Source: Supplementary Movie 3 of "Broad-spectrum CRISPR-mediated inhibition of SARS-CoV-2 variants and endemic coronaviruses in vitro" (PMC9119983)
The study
The authors deliver the RNA-cutting enzyme Cas13d and guide RNAs (crRNAs) into cultured human cells, challenge the cells with coronaviruses, and test whether guides matching viral RNA affect the virus and the cells.

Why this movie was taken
It is one of four live-imaging conditions (uninfected cells, infected cells, infected with Cas13d plus a non-targeting guide, infected with Cas13d plus a virus-targeting guide). This one is the non-targeting (NT) guide control. MRC-5 human lung fibroblasts were transduced with nuclear-localised (NLS) Cas13d and crRNA NT, then infected with the human coronavirus HCoV-229E at a multiplicity of infection of 0.01. Single panel, brightfield with fluorescence overlay, Incucyte system. Red: mCherry, made from the same construct as Cas13d (mCherry-P2A-NLS-Cas13d), marks expressing cells. Green: Cytotox Green Dye, used to stain dead cells. The printed clock runs from 0 d to 5 d; the methods state one scan every 3 h, but the frame count suggests about 2 h. Scale bar 400 µm; printed field 0.80 x 0.65 mm.

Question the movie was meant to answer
What happens to the shape, number and dye staining of these cells over five days, and when does any change occur?

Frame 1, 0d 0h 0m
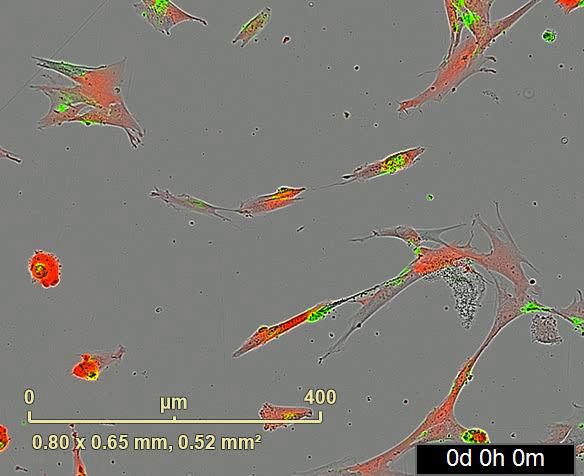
These are MRC-5 lung fibroblasts, adherent cells that normally stretch into spindles on actin bundles and focal adhesions and crawl over the substrate. HCoV-229E is known to enter through aminopeptidase N and copy its RNA in the cytoplasm. Here Cas13d is sent to the nucleus and carries a guide matching no viral sequence, so it should not cut the viral genome; the movie asks whether infection then runs its course. At an MOI of 0.01, only about one cell in a hundred should be infected at first, so most of these twenty or so cells would have to catch virus released by others.

Most cells are still spread, with long processes and contacts between neighbours. mCherry varies from faint to strong, showing uneven expression; because P2A separates it from Cas13d, it fills the cell and does not show where Cas13d sits. The culture is sparse and not pristine: a few strongly mCherry-positive cells are rounded or contracted, one with bleb-like bulges, and granular, mCherry-negative bodies look like cell remnants. This is too early for viral killing, so transduction or plating stress is likelier. Cytotox signal also lies in patches within spread cells that retain mCherry, so it probably includes vesicular dye or autofluorescence and cannot alone be counted as death.

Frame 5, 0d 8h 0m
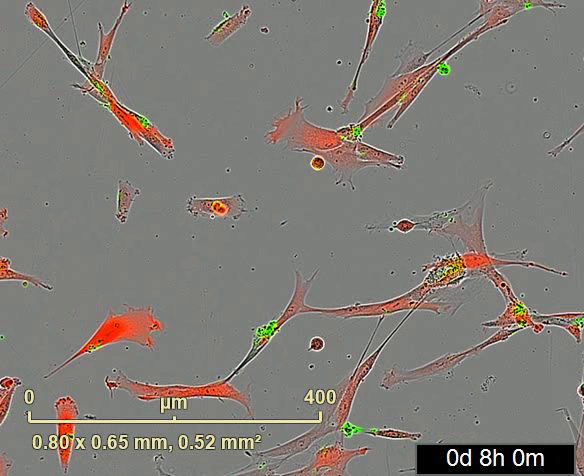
The fibroblasts are still alive and motile, with no sign of a spreading viral effect. Clusters rearrange, neighbours make and break contacts, and spindles lengthen within hours, which requires working actin, adhesions and membrane integrity. The clearest case is the contracted, strongly mCherry-positive cell at lower left: it elongates by 2 h and by 8 h has a broad leading lamella and a thin trailing tail. Its contraction was therefore reversible, probably a stress or plating state rather than death. It keeps a compact Cytotox patch throughout, strengthening the case for vesicular signal over nuclear staining of a dead cell.

The large granular remnant becomes compact and Cytotox-positive against the central cluster; neighbours may be pulling it in or engulfing it. Two small rounded bodies appear by 8 h without strong Cytotox, and could be mitotic or detaching cells. In other work a coronavirus cycle takes many hours, so at this MOI any infection is probably still confined to few cells.

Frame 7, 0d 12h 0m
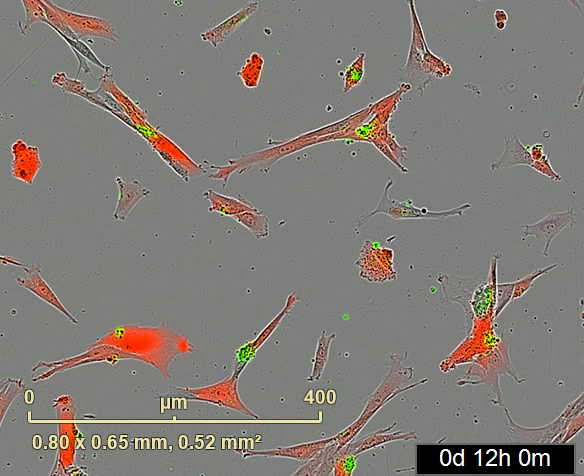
The fibroblasts are scattering from shared clusters into more separate cells, while individual cells switch between contracted and spread states. The long bridges in the central cluster are lost by 10 h, and by 12 h its remaining cells are gathered into a tighter knot. This probably reflects actomyosin tension breaking contacts as cells migrate.

Rounding is still not a death sentence. The isolated round body, suspected earlier of dividing or detaching, flattens by 10 h and is a slim spindle by 12 h, so it was a live cell attaching; no second daughter is seen. A Cytotox-positive, blebbed cell above the central group also regains a short spindle shape, which again argues against counting all Cytotox signal as death.

New compact, strongly mCherry-positive cells with knobbly edges appear at 12 h. The one near the left edge is probably the broad cell seen there at 10 h, now retracted. With mCherry retained and no clear Cytotox, it looks contracted rather than lysed. Early infection or expression stress could contribute, but no spreading cytopathic effect is evident.

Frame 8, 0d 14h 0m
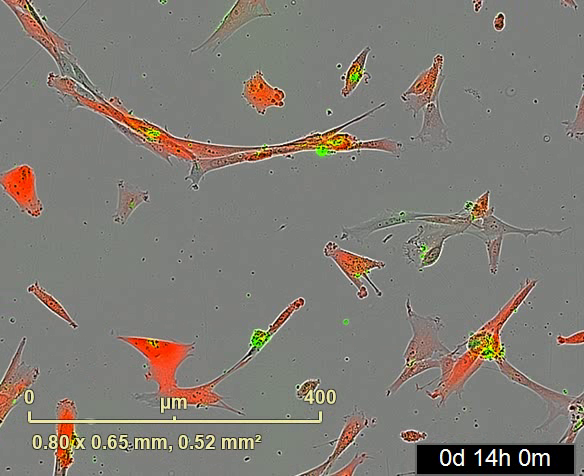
The contracted cells are spreading again, so their retraction at 12 h was another reversible swing in adhesion and contractility, not early lysis. The strongly mCherry-positive cell near the left edge flattens into a smooth-edged wedge, the compact upper one broadens, and the knobbly one near the centre sends out processes, all within 2 h. This weakens the suggestion that infection was behind the contraction.

The scattering noted at 12 h was also temporary: fibroblasts in the upper field line up end to end in one long arc, and the knotted cluster at lower right reopens into crossed spindles around a Cytotox-positive hub. The broad lower-left cell loses the long processes beside it and now joins its neighbour, still carrying its Cytotox patch.

One possible exception is a small spindle at lower centre, which is gone; a compact granular body nearby may be that cell rounded up, but it shows no clear Cytotox. No spreading cytopathic effect is visible.

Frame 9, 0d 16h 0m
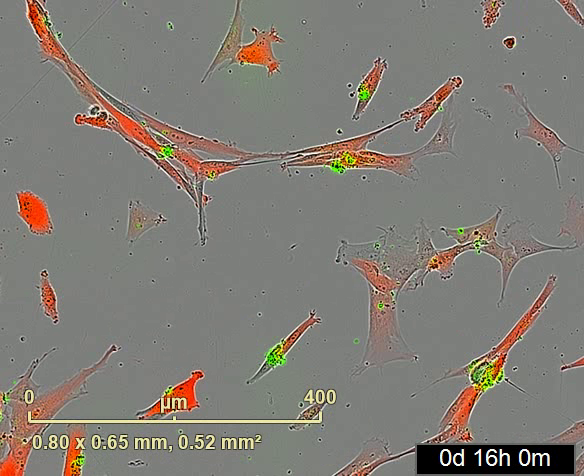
The fibroblasts keep exchanging partners, and the network reorganises without visible cell loss to lysis. The broad lower-left cell contracts into a compact wedge, and its bridge to the Cytotox-positive spindle breaks, leaving that spindle short and isolated. Contractile tension probably outpulled the adhesions between them. Elsewhere contacts form: the upper arc now meets the pair at its right end, and the mCherry-positive central cell sits against a sheet of flattened neighbours. A broad, faintly mCherry-positive cell now fans out below that sheet; it may be the pale cell lost from the crossed spindles at lower right, though two hours between frames leaves its identity uncertain.

Local contraction alongside spreading argues for individual motility cycles rather than a common viral response. The granular body suspected at 14 h of being a rounded cell now looks more elongated, weakening the case for death. Cytotox signal remains mostly in the cells and hubs that already had it, so no wave of membrane failure has begun.

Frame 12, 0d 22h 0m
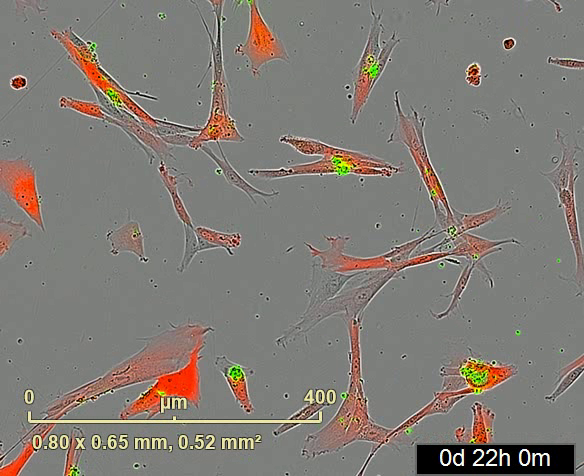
The fibroblasts are still remodelling their contacts, and at 22 h there is no sustained loss of spread cells. The long upper arc fails: after a strongly mCherry-positive neighbour joins it at 18 h and withdraws by 20 h, the chain separates into a bundle, a stretched triangular cell, a trailing string and an isolated pair carrying its Cytotox patch. Migration with uneven pulling on cell contacts probably drives this.

The Cytotox-rich hub cell at lower right is informative: it rounds at 18 h, lengthens by 20 h and spreads a thin lamella by 22 h, keeping mCherry throughout. A lysed cell could not do this, so its signal does not mark death. The Cytotox-positive spindle isolated at 16 h likewise lengthens, contracts sharply, then partly respreads.

A few mCherry-positive bodies are rounded, including a lobed one at upper right, knobbly at 20 h and more compact now. This could be early death, but it lacks clear Cytotox, and a nearby round body seems to become a spindle between 20 and 22 h.

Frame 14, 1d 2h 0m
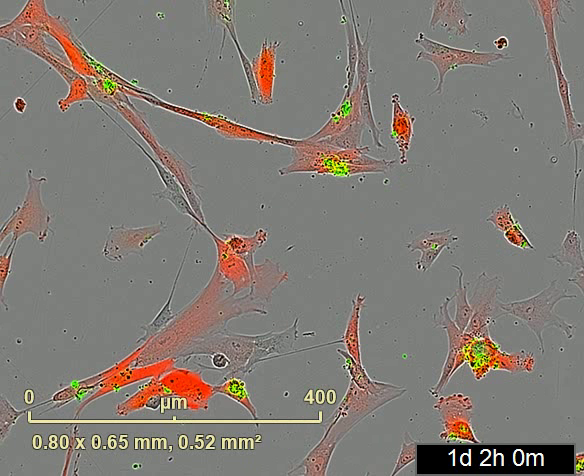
The fibroblasts have rebuilt a connected network about a day into infection, so their adhesion and motility remain intact. The broad lower-left cell extends its lamella by 1d 0h and by 1d 2h contacts a strongly mCherry-positive cell, probably one leaving the central cluster. An mCherry-positive spindle now bridges the upper bundle to the Cytotox-carrying pair. Meanwhile the crossed central spindles disperse, and pale cells collect around the Cytotox-rich hub at lower right. Contacts thus seem to be redistributed by migration and traction rather than destroyed.

The lobed body suspected of early death probably recovers: a similar cell nearby puts out a process at 1d 0h and is spindle-shaped by 1d 2h, though the displacement leaves its identity uncertain. A new round, mCherry-negative body lies against a pale cell at lower centre without clear Cytotox; it could be mitotic, detaching or dying. A small Cytotox-speckled cell at right is compact. These are isolated cases, so no spreading cytopathic effect is visible, although early infection need not change cell shape.

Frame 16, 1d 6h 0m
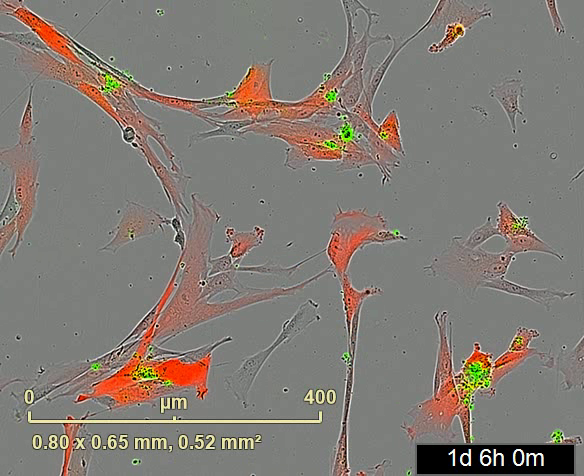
The fibroblasts are still gathering into clusters, and spread cells are not giving way to dead ones. The isolated mCherry-positive cell above the long arc flattens by 1d 4h and joins the arc as a broad triangle by 1d 6h, while the blebbed spindle reaches the group at its right end and smooths out. A branched, mCherry-positive cell probably leaves the central cluster and spreads a fan-shaped lamella. Rho-driven contraction and Rac-driven protrusion probably underlie these switches.

The compact, Cytotox-speckled cell at right stretches out by 1d 4h and then joins pale neighbours, so its compaction was not death. The round body at lower centre is gone by 1d 4h; with no clear daughter pair, division is unproven and it may have respread or detached.

Two cases need watching: a compact, bright Cytotox body now sits apart from the patch in the upper group and could be a dying cell or clumped vesicles, and the lower-right hub is knobbly again but keeps mCherry. Neither amounts to a spreading cytopathic effect.

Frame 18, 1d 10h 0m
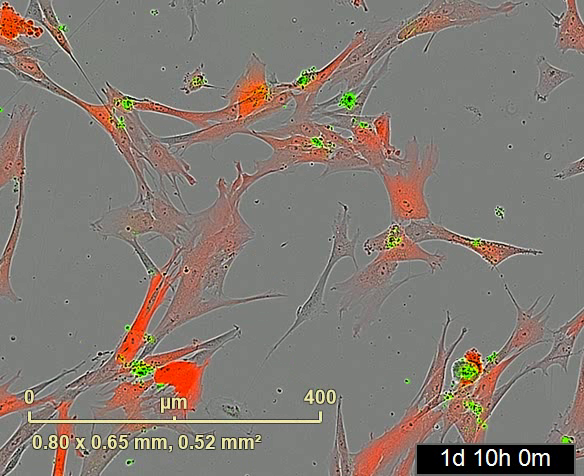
The fibroblasts are still building a network, and sustained rounding is limited to a few cells. The broad central cell extends a process to the upper group, closing a chain of contacts around a cell-poor gap. The fan-shaped, mCherry-positive cell probably breaks its long tether, contracts to a block by 1d 8h, then respreads a wide lamella to meet the same group. The Cytotox granules at its base now lie on the neighbour below, suggesting that some signal is debris or vesicles passed between cells, or was never its own.

The lower-right hub now looks more worrying: it becomes a smooth, Cytotox-rich ball with mCherry reduced to a cap, while its neighbours stay spread. It may be dying, although it has respread before. In the upper left, a round mCherry-positive body at 1d 8h is followed by a strongly blebbed mass without clear Cytotox, consistent with contraction or early apoptosis. These separate cases do not yet show a spreading viral effect.

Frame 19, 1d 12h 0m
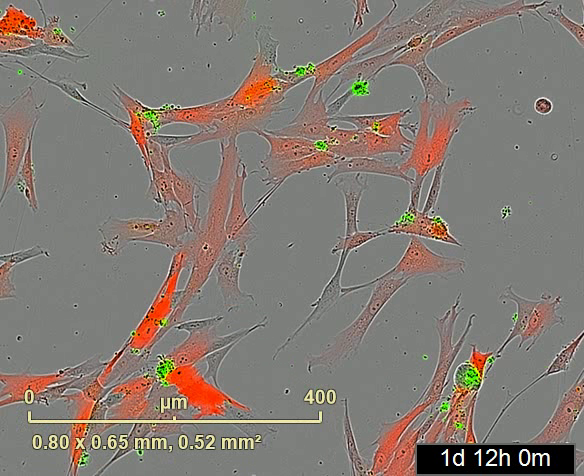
The fibroblasts are pulling their network into straighter, tenser straps, so traction and adhesion still work at 36 h. The broad central cell narrows into a long strap, with a slimmer cell beside it, linking the upper group to the lower-left cluster. The pale spindle at lower centre gains a bridge to the Cytotox-speckled group, while the cell beneath that group stretches out. In the lower-left cluster, the brightest mCherry-positive cell spreads a ragged lamella away from a Cytotox-rich clump, which compacts at its rear; the clump may be shed debris or a separate dying cell.

The lower-right hub remains a smooth, Cytotox-rich ball, strengthening the case for death. Its mCherry "cap" now has a pointed, spread outline and may instead belong to a neighbour. A crisp sphere without Cytotox appears at upper right near where a small spread cell was lost, probably that cell rounding for mitosis or detaching. The blebbed upper-left mass persists and keeps mCherry. Damage still looks isolated rather than spreading.

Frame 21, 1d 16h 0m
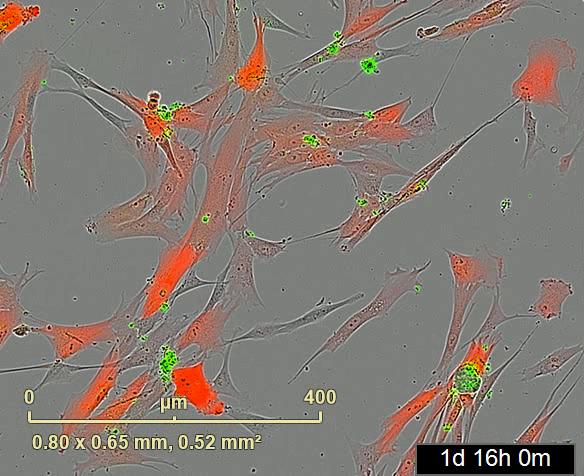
The fibroblasts are still migrating and changing partners at 40 h, with spread cells dominating the culture. A strongly mCherry-positive cell breaks from the central sheet by 1d 14h, leading with a fan-shaped lamella and trailing a long tail. By 1d 16h it has moved further away, and the Cytotox-speckled cells behind it are drawn into a long spindle, probably by traction along that link. A pale lower-centre spindle apparently contracts to a ragged disc, then re-elongates within 2 h.

The crisp sphere at upper right is gone by 1d 14h, and two small, similar spread cells now flank its former place, joined by a thin thread. This is probably a division, with the thread a late cytokinetic bridge, although the split itself falls between frames. It would mean that at least some fibroblasts are still completing mitosis.

The lower-right Cytotox-rich ball has now failed to respread for about 6 h, so death is likelier; the mCherry "cap" spreads as a ragged fan and is probably a neighbour. A beaded stack of blebs on an upper-left mCherry-positive cell and a dark body at the left edge lack clear Cytotox. Possible early death remains scattered, with no visible spread.

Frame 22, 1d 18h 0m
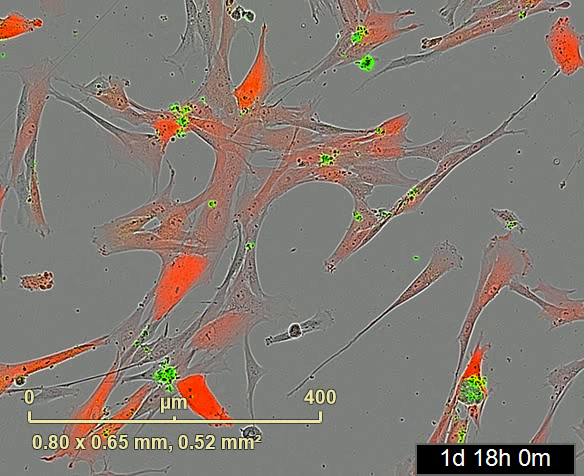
The fibroblasts are still trading adhesion for traction at 42 h, and several cells contract sharply while the network holds. The fan-shaped, mCherry-positive cell at upper right collapses its lamella into a block but keeps pulling on its long tail, which stays anchored to the Cytotox-speckled spindle. The triangular mCherry-positive cell by the lower-left cluster is drawn into a narrow, tense strap, and the larger pale spindle leads with a broad front while its tail thins behind it.

Some contractions look less healthy. A small, blebbed, weakly mCherry-positive body now lies near the left edge, possibly the spiky cell seen there before. The other lower-centre spindle has apparently shortened around a dark round body, and a round cell lies below it. None shows clear Cytotox, so stress, early apoptosis or temporary retraction all remain possible.

The beaded blebs on the upper-left cell are gone. The lower-right Cytotox-rich ball stays unspread after about 8 h, but its neighbours show no matching Cytotox uptake.

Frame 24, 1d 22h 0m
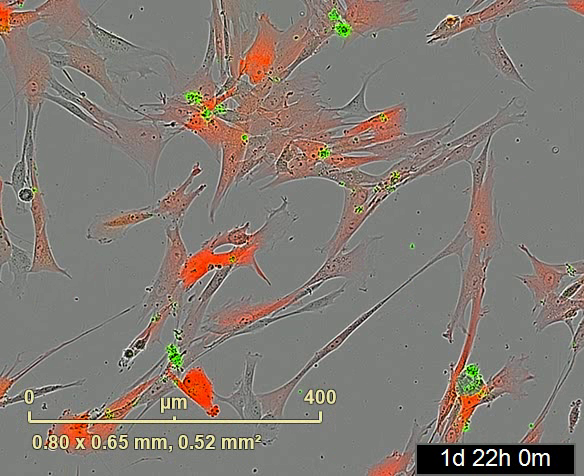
The fibroblasts break one main link in their network and build another, so at 46 h tension is still rearranging living cells. The broad strap joining the upper group to the lower-left cluster narrows at its lower end by 1d 20h, and by 1d 22h it has retracted into a pointed tail, leaving a gap. At right, the broad mCherry-positive cell elongates to reach the tethered spindle, and the large pale spindle touches its side. The tether to the collapsed fan-shaped cell is lost by 1d 20h; that cell probably crawled out of view.

The suspected unhealthy cells mostly recover: a spread, three-cornered cell replaces the blebbed body near the left edge within 2 h, and the lower-centre round cell apparently flattens. Blebbing here is thus often reversible.

The lower-right Cytotox-rich ball stays unspread after about 12 h, so it is probably dead. A new crisp round cell and beaded dark bodies at left lack clear Cytotox; no spreading cytopathic effect is visible.

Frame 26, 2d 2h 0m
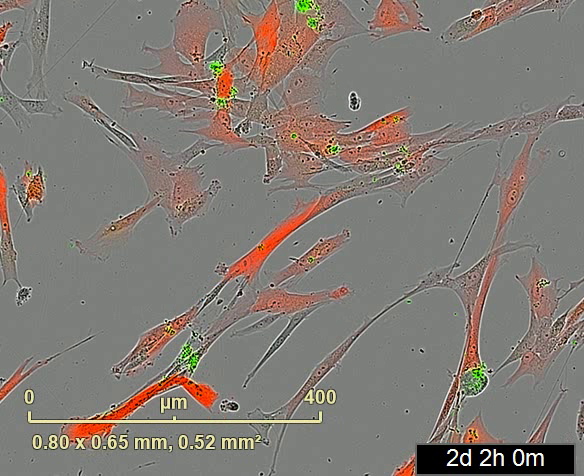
The fibroblasts replace the link broken at 46 h, so their protrusion and adhesion still work at 50 h. The strongly mCherry-positive, branched cell of the lower-left cluster narrows and meets a pale process from the upper group by 2d 0h, then is drawn into one long, tense strap by 2d 2h. Over the same hours, a Cytotox-speckled spindle beside it thins at its upper end, breaks free and stays elongated, which fits traction parting its contacts rather than lysis.

Compact bodies are now slightly more numerous. A pale cell by the central sheet slims by 2d 0h, and a crisp, lobed body lies near its former site by 2d 2h; others appear beside the lower-left cluster and near the left edge. Most lack clear Cytotox, so detachment, early apoptosis or mitosis remain possible, and earlier rounding often reversed.

The Cytotox-rich ball stays unspread after about 16 h, while an mCherry-positive wedge now lies clear of it, supporting the view that the "cap" was a neighbour. No Cytotox wave follows.

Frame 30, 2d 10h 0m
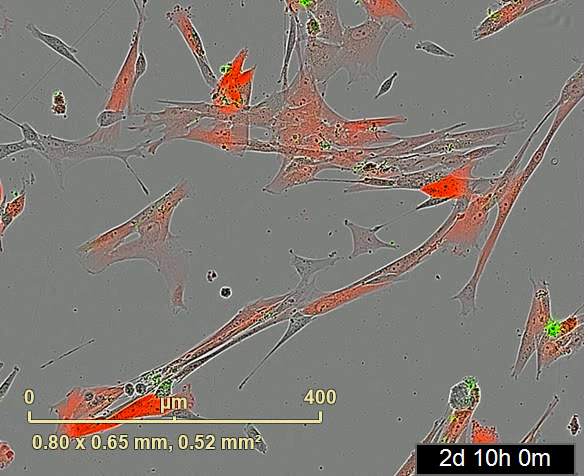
The fibroblasts snap the strap they had rebuilt at 50 h, then assemble a longer one, but the culture has stopped filling the field. By 2d 4h the strongly mCherry-positive cell has lost its lower-left attachment and recoiled toward the central sheet, its tail ending in beads. It contracts to a compact body by 2d 8h, then is probably the bright triangular cell beside the sheet at 2d 10h. Meanwhile spindles from the lower-left cluster align end to end and by 2d 8h reach the broad mCherry-positive cell at right. The cells' total footprint slips from about 45% of the field at 2d 2h to 38% at 2d 10h. Narrowing into straps, emigration and cell loss could each contribute; in the study's uninfected and virus-targeting cultures the sheet is still expanding at these hours.

The crisp lobed body is gone by 2d 4h, when a slim spindle lies nearby, and a compact body at 2d 8h is likewise followed by a spindle, so rounding still often reverses.

Cytotox signal fades by more than half across the field, in the upper and lower-left clumps as well as in the ball that has not respread for about 24 h. The ball is probably a corpse, but its dimming is not special to it; clearance, DNA loss or bleaching could all contribute. A bright Cytotox clump at right by 2d 8h is an exception. Spreading death is not yet visible.

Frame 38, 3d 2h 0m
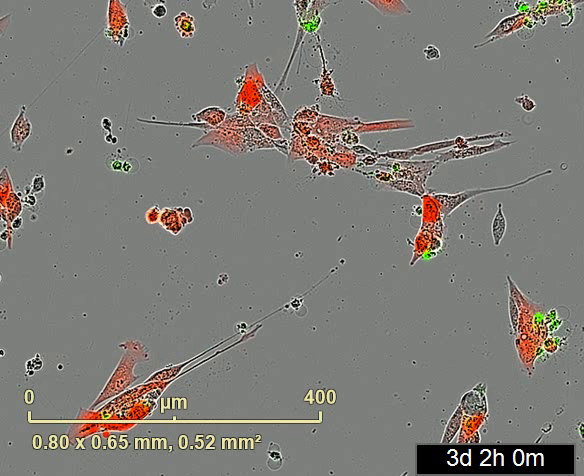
The culture now crosses from reversible contraction into collective collapse, the first change that looks like a spreading cytopathic effect. The shift builds gradually: the cells' footprint keeps shrinking, from about 38% of the field at 2d 10h to 33% at 2d 16h and 24% at 3d 2h, and a blebbed mCherry-positive spindle becomes a lobed body by 2d 16h that does not respread. Others still migrate and hold long straps at 2d 16h. By 2d 18h the forked mCherry-positive group left of centre pulls apart, and by 3d 2h it is a knot of lobed, rounded bodies. Between 2d 20h and 3d 0h the long strap to the lower-left cluster breaks, leaving beaded threads, and the central sheet's left bridges are lost. The sheet then shrinks and fills with round, blebbed cells.

Failing adhesions and apoptotic blebbing probably drive this. Many rounded cells keep mCherry. Cytotox, almost absent at 2d 12h to 2d 16h, returns only locally, at the upper hub, the upper-right group and the right-hand clump, so shape failure largely precedes detectable membrane leakage.

The timing fits several rounds of HCoV-229E spread from a low MOI; in other work MRC-5 cells show cytopathic effect by day 3 (PMC11218498). In the study's companion movies, infected cells without Cas13d are also coming apart at 3d 2h, while uninfected cells and cells with the virus-targeting guide form continuous sheets. Culture age or transduction alone is therefore an unlikely cause, and the NT guide shows no obvious protection, though each condition is one field.

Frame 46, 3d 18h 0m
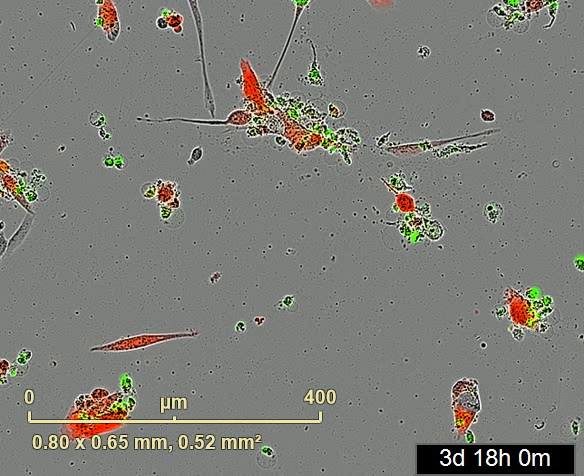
The culture now moves from shape collapse to membrane rupture, so Cytotox becomes a more reliable death marker. The clearest case is the small ragged cell above the central sheet, which loses mCherry and gains Cytotox by 3d 4h beside a thin blister, as expected when a failing membrane lets soluble protein out and dye in. The sheet loses its right-hand arm by 3d 6h, and the pale cells linking it to the right-hand group break into Cytotox-positive blebs by 3d 10h. By 3d 18h much of the sheet is debris, some with thin blisters. This fits apoptosis passing into lysis; in other work HCoV-229E infection activates caspase-3, which cleaves the pore-former gasdermin E and drives part of the lytic death (PMC11209299). Nothing here reports either protein.

Death is staggered: the knot left of centre gains Cytotox gradually while keeping mCherry. Some cells still have working adhesions. A spindle extends down from above, and the spread lower-left cell probably rounds within 2 h, by 3d 6h, stays round at 3d 8h, then respreads from 3d 10h into one long spindle, so even now rounding can reverse. Asynchronous loss fits successive rounds of infection, with no obvious protection from the NT guide. The study's uninfected and virus-targeting cultures are confluent at these hours, which makes general culture stress a weaker explanation.

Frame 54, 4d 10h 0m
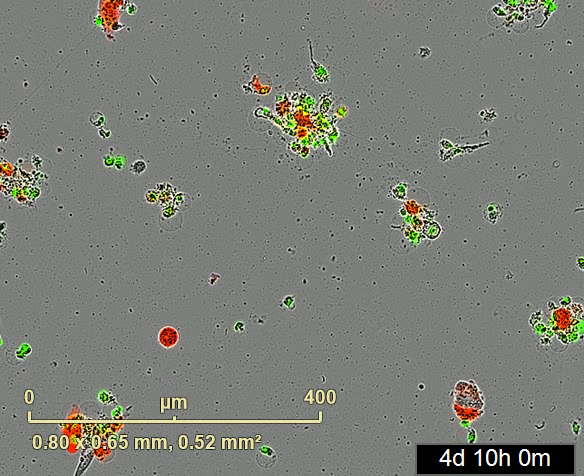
The last spread fibroblasts lose their adhesions one by one, so almost no attached network survives at 4d 10h. The pale spindle right of the central sheet shows how fast this can be: still stretched at 3d 20h, it has contracted within 2 h to a small, mCherry-positive body on thin retraction threads. It holds that shape at 4d 0h, swells clear blisters at 4d 2h, and by 4d 4h is a Cytotox-marked remnant beside a larger, empty blister. Contraction, blistering and leakage thus follow one another within about 8 h. The sheet's mCherry-bright pointed cell collapses to a fragment by 4d 4h, and the strap from above is lost between 4d 8h and 4d 10h.

Rounding and leakage remain separable. The lower-left spindle shortens slowly, then becomes a smooth sphere by 4d 8h, keeping mCherry without clear Cytotox, so its membrane is probably still intact. The knot left of centre, by contrast, has now lost most mCherry, suggesting leakage.

A spindle-like process below the lower-left cluster suggests at least one holdout. Continued staggered loss still fits viral spread unhindered by the NT guide. Products of dying neighbours could add to it, but the study's uninfected and virus-targeting cultures remain confluent, so failing culture conditions alone are unlikely.

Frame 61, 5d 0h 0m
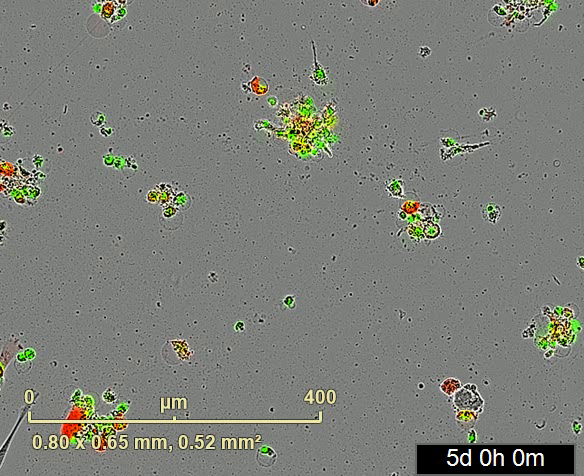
The remaining rounded fibroblasts now rupture one by one, so death is nearly complete at day 5. The mCherry-filled sphere that came from the lower-left spindle shows the steps: it is smooth until 4d 14h, shrunken and knobbly at 4d 16h, and at 4d 18h balloons on one side into a blister still filled with mCherry. By 4d 20h the blister is empty and the cell is a Cytotox-positive remnant. Soluble protein thus enters a swelling bleb before the membrane leaks, which fits lysis following apoptosis, though direct lysis is possible. The central sheet loses its mCherry core by 4d 16h, and the right-hand group's bright cell yields between 4d 20h and 5d 0h.

At lower right, one clumped cell turns Cytotox-positive by 4d 14h, while its neighbours separate without clear staining, so even touching cells fail at different times.

A few cells survive. At 4d 12h two pale processes coexist, one below the lower-left cluster and one at the left edge, so at least two cells are probably alive; they slip in and out of view, and by 5d 0h a spread mCherry-positive cell lies near a long spindle at that edge. Such survivors may be uninfected or late-infected. The study's uninfected and virus-targeting cultures are confluent sheets at day 5, while infected cells without Cas13d are mostly debris, so virus is the likeliest cause of this loss and the NT guide gave no obvious protection.

